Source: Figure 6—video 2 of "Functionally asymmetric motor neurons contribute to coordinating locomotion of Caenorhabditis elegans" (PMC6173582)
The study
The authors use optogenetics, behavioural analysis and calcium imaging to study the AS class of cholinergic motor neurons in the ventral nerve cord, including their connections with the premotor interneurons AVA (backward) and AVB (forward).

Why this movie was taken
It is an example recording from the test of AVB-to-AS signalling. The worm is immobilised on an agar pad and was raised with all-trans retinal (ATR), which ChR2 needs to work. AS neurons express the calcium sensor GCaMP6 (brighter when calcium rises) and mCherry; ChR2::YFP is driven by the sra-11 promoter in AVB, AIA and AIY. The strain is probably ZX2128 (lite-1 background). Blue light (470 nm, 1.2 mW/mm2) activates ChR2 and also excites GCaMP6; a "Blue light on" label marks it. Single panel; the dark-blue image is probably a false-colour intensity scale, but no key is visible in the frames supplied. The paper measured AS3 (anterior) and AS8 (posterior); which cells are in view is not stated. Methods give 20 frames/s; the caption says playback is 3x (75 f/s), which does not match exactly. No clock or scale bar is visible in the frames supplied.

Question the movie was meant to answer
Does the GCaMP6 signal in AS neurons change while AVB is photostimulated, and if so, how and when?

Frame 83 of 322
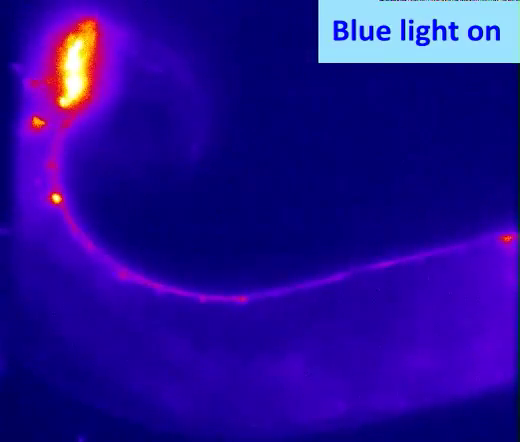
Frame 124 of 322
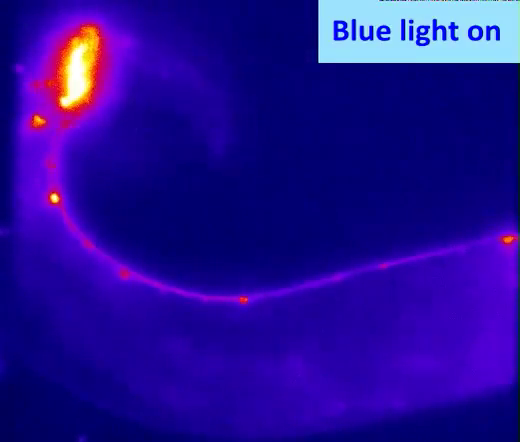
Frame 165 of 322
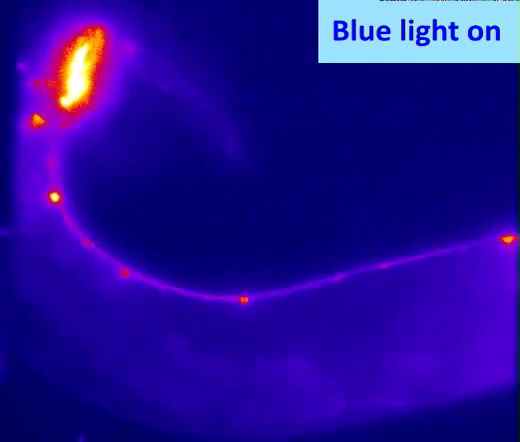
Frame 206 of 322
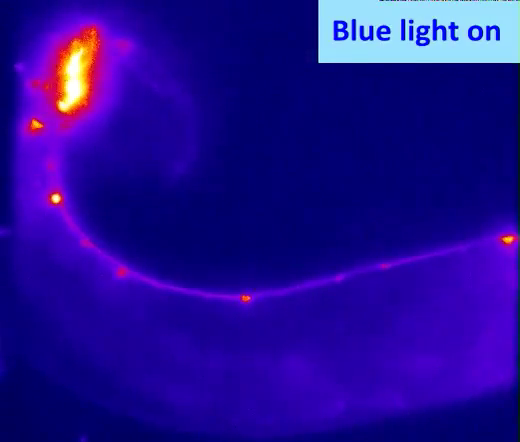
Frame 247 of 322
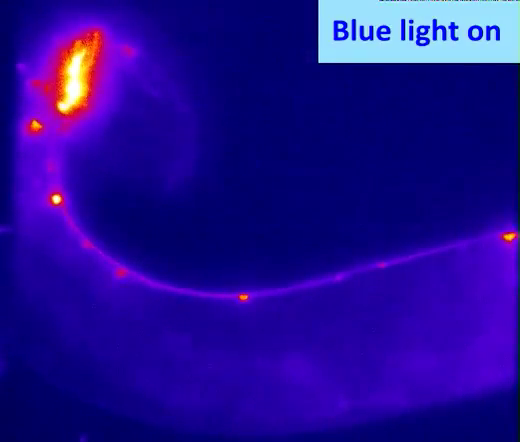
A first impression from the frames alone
AS calcium rises only after about 3 s of AVB light, almost together along the cord, and then holds without adapting. Seen: the separate cell bodies dim or stay flat until about frames 56-65, then all turn upward between roughly frames 61 and 69 and stay raised to frame 312, while the body glow does not rise. Known: ChR2 opens within milliseconds, electrical contacts act quickly, and GCaMP6 usually reports calcium within hundreds of milliseconds, so direct AVB-to-AS drive should appear much sooner. Inference: AS cells may need a slow step, such as a change in network state, release from inhibition, an indirect AIA/AIY or neuromodulatory route, or movement feedback. The shared onset argues for a common trigger rather than slow loading in each cell. The companion AVA recording also shows a slow rise, so a ChR2-independent response to blue light is a serious alternative.

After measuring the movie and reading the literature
Motor neurons brighten three seconds after the light
In one worm, four of the five nerve cells we could follow first dimmed and then began to brighten about three seconds after the light came on, and mostly stayed bright; why they waited is untested, and the paper's own averaged graphs already show a shorter version of this lag, with a small late rise even in control worms.

No test of cause is possible here: there is no second AVB movie, no no-retinal movie, no red channel, and the paper's controls stop at 3 s. What follows concerns one worm.

Seen: four of five tracked cells dim, then turn upward about 2.6-3.3 s after blue light begins. The clock rests on about 308 lit frames against a stated 15 s at 20 frames per second. At 3 s these four are still at 57-83% of their start; by the end they stand 1.4 to 2.8 times above the trough. Hidden early fading does not explain it: a true delay fits better in four of four cells, and synthetic prompt rises did not mimic it. Six of six body patches stay flat.

Against a simple story: the fifth cell, beside the bright head mass, does not recover; two of fourteen cord segments are not raised; two puncta fade. The mid cell turns roughly 0.4 s after the anterior one, so the onset is near-shared rather than simultaneous. 'Without adapting' holds for three of the four cells; the other sags about 10% per 100 frames.

The anterior cord bends ventrally as the rise begins. A posture check argues against a pure movement artefact: when the cord returns late in the movie, two cells whose row position recovers remain nearly twice the trough, although one had faded by a tenth. Focus is not excluded. Nor is a motor trigger well supported: of three movements, only one coincides with a rise.

The paper already plots much of this. In Figure 6A III the AVB group dips and turns up at about 0.7-0.8 s; the unc-7 group also responds late. The supplement shows AS3 and AS8 correlated at zero lag. The text does not mention the lag. The no-retinal group also climbs late, to about 0.12, despite the statement that it did not increase, so a response independent of ChR2 remains a serious rival. Figure 7 and author response images 4 and 5 add no latency.

In the AVA movie all six spots rise, but delay is favoured in only two.

My reading, a little under even odds, is opsin-driven excitation with a variable network delay. The network part and the variation between worms are inference. New beyond the paper are only this worm's later onset and its course to 15 s. Single-worm 15 s traces with no-retinal controls and mCherry would settle it.

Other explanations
1. Blue-light response without ChR2, or recovery of sensor photophysics: about 25%. For: no-retinal worms in Fig. 6A III and 6B dip and then rise late to about 0.12 at 3 s, although the text says 'no increase'. Against: retinal worms reach about four times more. Controls stop at 3 s, just as this movie starts to rise.
2. A specifically slow chemical or neuromodulatory route: about 15%. For: in unc-7 the AVB response persists and climbs only after about 1 s, so UNC-7 coupling is not required. Against: no release mutant tested.
3. Movement, rolling or focus change: about 10%. For: the cord shifts with the rise; two puncta fade as others sharpen; the x=118 cell fades about 10% as the cord returns; no mCherry. Against: signal stays 1.9-2.8 times trough in three cells after the late movement, with position recovered at two of them; the mid cell's total grows 2130 to 5186.
4. Prompt rise hidden under early fading, including YFP that may pass the 532/18 filter: about 5%; disfavoured in 4 of 4 cells.

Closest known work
Nearest: PMC6173582 (source, opened). Same experiment, dip then delayed synchronous rise, plotted to 3 s. Left as new: one worm's later onset (about 3 s) and its mostly sustained course to 15 s.
PMC10632145 (passages read): in head neurons, kernels for many pairs vary across trials and animals, presumably from state and history. Same: timing is not fixed. Differs: no AS cells, AVB hard to identify.
PMC5120884 (passages read): RID, with AVB input, lags motor transitions. Differs: no AVB stimulation or AS recording.
PMC5364397, PMC5780044, PMC8139836: search results only, not opened; AVA to A-type coupling, A-type oscillators, motor feedback to AIY. None mentions AS latency in the abstract seen.

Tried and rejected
Prompt rise under fading: disfavoured in 4 of 4 cells. Whole-field brightening: 6 of 6 body patches flat. Unknown clock: about 308 lit frames match 15 s at 20 fps. Pure position artefact: brightness stays when posture recovers at 2 cells; focus not excluded. Posture-matched frames for the anterior cell: none available, and its brightness correlates weakly with position (r 0.31). Motor event as trigger: lowered, 1 of 3 movements. Shared onset in the AVA movie: not found. Searches found no closer paper.

